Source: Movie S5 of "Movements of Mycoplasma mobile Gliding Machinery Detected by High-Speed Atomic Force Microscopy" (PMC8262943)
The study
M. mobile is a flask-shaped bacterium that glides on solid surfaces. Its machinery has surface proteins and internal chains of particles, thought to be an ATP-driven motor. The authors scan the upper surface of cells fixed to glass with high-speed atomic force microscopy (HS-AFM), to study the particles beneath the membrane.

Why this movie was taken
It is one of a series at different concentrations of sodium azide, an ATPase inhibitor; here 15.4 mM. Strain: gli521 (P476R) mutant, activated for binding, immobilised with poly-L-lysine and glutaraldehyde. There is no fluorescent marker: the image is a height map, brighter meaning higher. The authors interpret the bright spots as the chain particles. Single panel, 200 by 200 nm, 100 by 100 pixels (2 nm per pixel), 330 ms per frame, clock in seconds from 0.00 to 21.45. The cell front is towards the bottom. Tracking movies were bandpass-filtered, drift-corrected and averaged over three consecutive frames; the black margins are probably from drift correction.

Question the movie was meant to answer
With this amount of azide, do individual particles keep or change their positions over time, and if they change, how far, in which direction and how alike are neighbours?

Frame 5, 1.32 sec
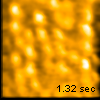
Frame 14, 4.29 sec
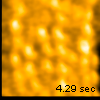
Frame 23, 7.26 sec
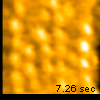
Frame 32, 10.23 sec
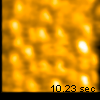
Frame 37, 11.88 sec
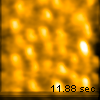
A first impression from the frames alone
Height and side are coupled: particles that sink go toward the cell's left, particles that rise go toward the cell's right. Seen: the notes found no overall preferred side, but sorting the large events by height change gives a pattern. The tall rear particle drops and reappears about 13 nm toward the steep flank (cell's left if not mirrored), then rises about 13 nm the other way, then dims and moves about 6 nm back toward the low site. The rear opposite-flank particle drops with a shift of about 11 nm to the same side. A central particle rises while moving about 9 nm right (11.9 to 14.9 s). Another flattens while moving 7 to 10 nm left (by 17.5 s). In the 8.6 to 9.9 s episode several particles reappear or broaden to the right, while the one that loses relief goes left. Inference: particles may move on a fixed oblique path, as in a tilting lever, with both directions about equally frequent because strokes and recoveries are both sampled. Established: the reported stroke is right and inward, so the pairing is opposite here unless the image is mirrored; if mirrored, these events would match stroke and recovery. The pattern is post hoc, from a few events.

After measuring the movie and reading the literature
Sinking motor particles step left, rising ones return
In this one cell, motor particles beneath the membrane tend to drop when they step to the cell's left and rise when they step back right; the link is in the pixels (27 of 38 large steps), but it is the movement the paper already reports from this movie.

The first reader noticed that particles which sink shift toward the cell's left, and those which rise shift toward its right. The concern was that the pattern came from a few chosen events. I tracked every spot and compared its change in relief with its sideways step over the same interval.

The pattern is there in this cell. The tall rear particle goes from 78 to about 90 nm across the image while losing relief, stays low until about frame 37, returns to 82-84 nm while regaining relief, and ends dim at 90 nm. The pairing holds in 27 of 38 large steps and 22 of 30 longer tracks; the correlation is 0.29, outside the range obtained by shifting each track's steps in time. It is present without time averaging, and does not reverse between flanks. Uncoupled simulated particles, even under an asymmetric tip, did not produce it.

Several measurements cut the other way. Eleven of 38 steps do not fit, and without the five strongest tracks the correlation halves. In the other cells sideways coupling is borderline without azide, absent at 76.5 mM, and present at 765 mM, where the motor should be quietest and where it rests on a few tracks. Coupling along the chain runs forward in one cell and backward in another. The count of steps alone can mislead, as one simulation showed.

What is seen is a link between apparent height and position. The favoured reading is a two-position movement, high at home and low about 9 nm to the left, followed by return. That it is the motor's stroke, or a fixed lever, is untested here: there are no trace and retrace scans, and each condition has one cell.

The source paper already reports the finding. Its Results give 9.1 nm left and 2.3 nm inward for this movie, with 11 returning particles. Figure 4A marks the same rear particle, and Figure 4B-C plot falling profiles that shift one way and rising ones that shift back. The puzzle about mirroring arises from the abstract, which says right. Figure 6 draws the lower side of the cell although the upper was scanned; turning about the cell axis converts left to right. A 2025 review repeats the leftward description.

The all-track test supports a result based on manual measurement; the other movies are a caution about its generality. Neither makes the observation new.

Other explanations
1. Imaging asymmetry (tip shape, scan lag, soft-membrane response), about 25%. For: each movie has its own coupling direction, following neither the cell axis nor the image axes, and S7 keeps a sideways coupling at full inhibition. Against: dilation by a symmetric or one asymmetric tip with uncoupled particles gave |r| at most 0.07 sideways; lines are scanned left to right, and trailing lag would tend to displace tall particles image right, opposite to S5 (inference). Soft contact was not modelled.
2. Curved-background shift, about 3%: should reverse between flanks; it does not, though it weakens on the right.
3. Residual drift, about 2%: time-median motion was removed.
4. Hand-off between two static features, or between the lobes of one particle, about 15%, overlapping the favoured reading. For: gradual cross-fades, though three-frame averaging also gives these. Against: Fig. 2H shows the two lobes along the particle's long axis, whereas the steps cross the chain.
5. Selection by the first reader, under 3%: the all-track test finds it.

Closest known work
PMC8262943 (opened): same movie, particle, pairing, distances and return. Left as new is only the test on all tracks and the comparison between movies.
PMC11852755 (opened by passages): review repeating about 9 nm left and 2.3 nm inward with a returning movement.
PMC11864180 (opened by passages): cryo-EM of the twin motor with a proposed conversion of rotation; no height/side coupling in the passages read.
PMC8406192 (opened by passages): isolated dimers with swaying protrusions, not particles in cells.
PMC6935860 (listed only): conformational change of the internal structure with ATP analogues.

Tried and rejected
Curvature artefact (no sign change between flanks). Averaging as sole cause (unaveraged S3). Hard asymmetric-tip dilation alone. The step-count test as evidence (false positive in simulation). A forward component in S5: r=0.27-0.28 but 0.05-0.16 and mostly not significant in the S3 copies, so not relied on. A rule for all cells: not upheld. Mirroring: not needed, since Results and Fig. 4 say left.

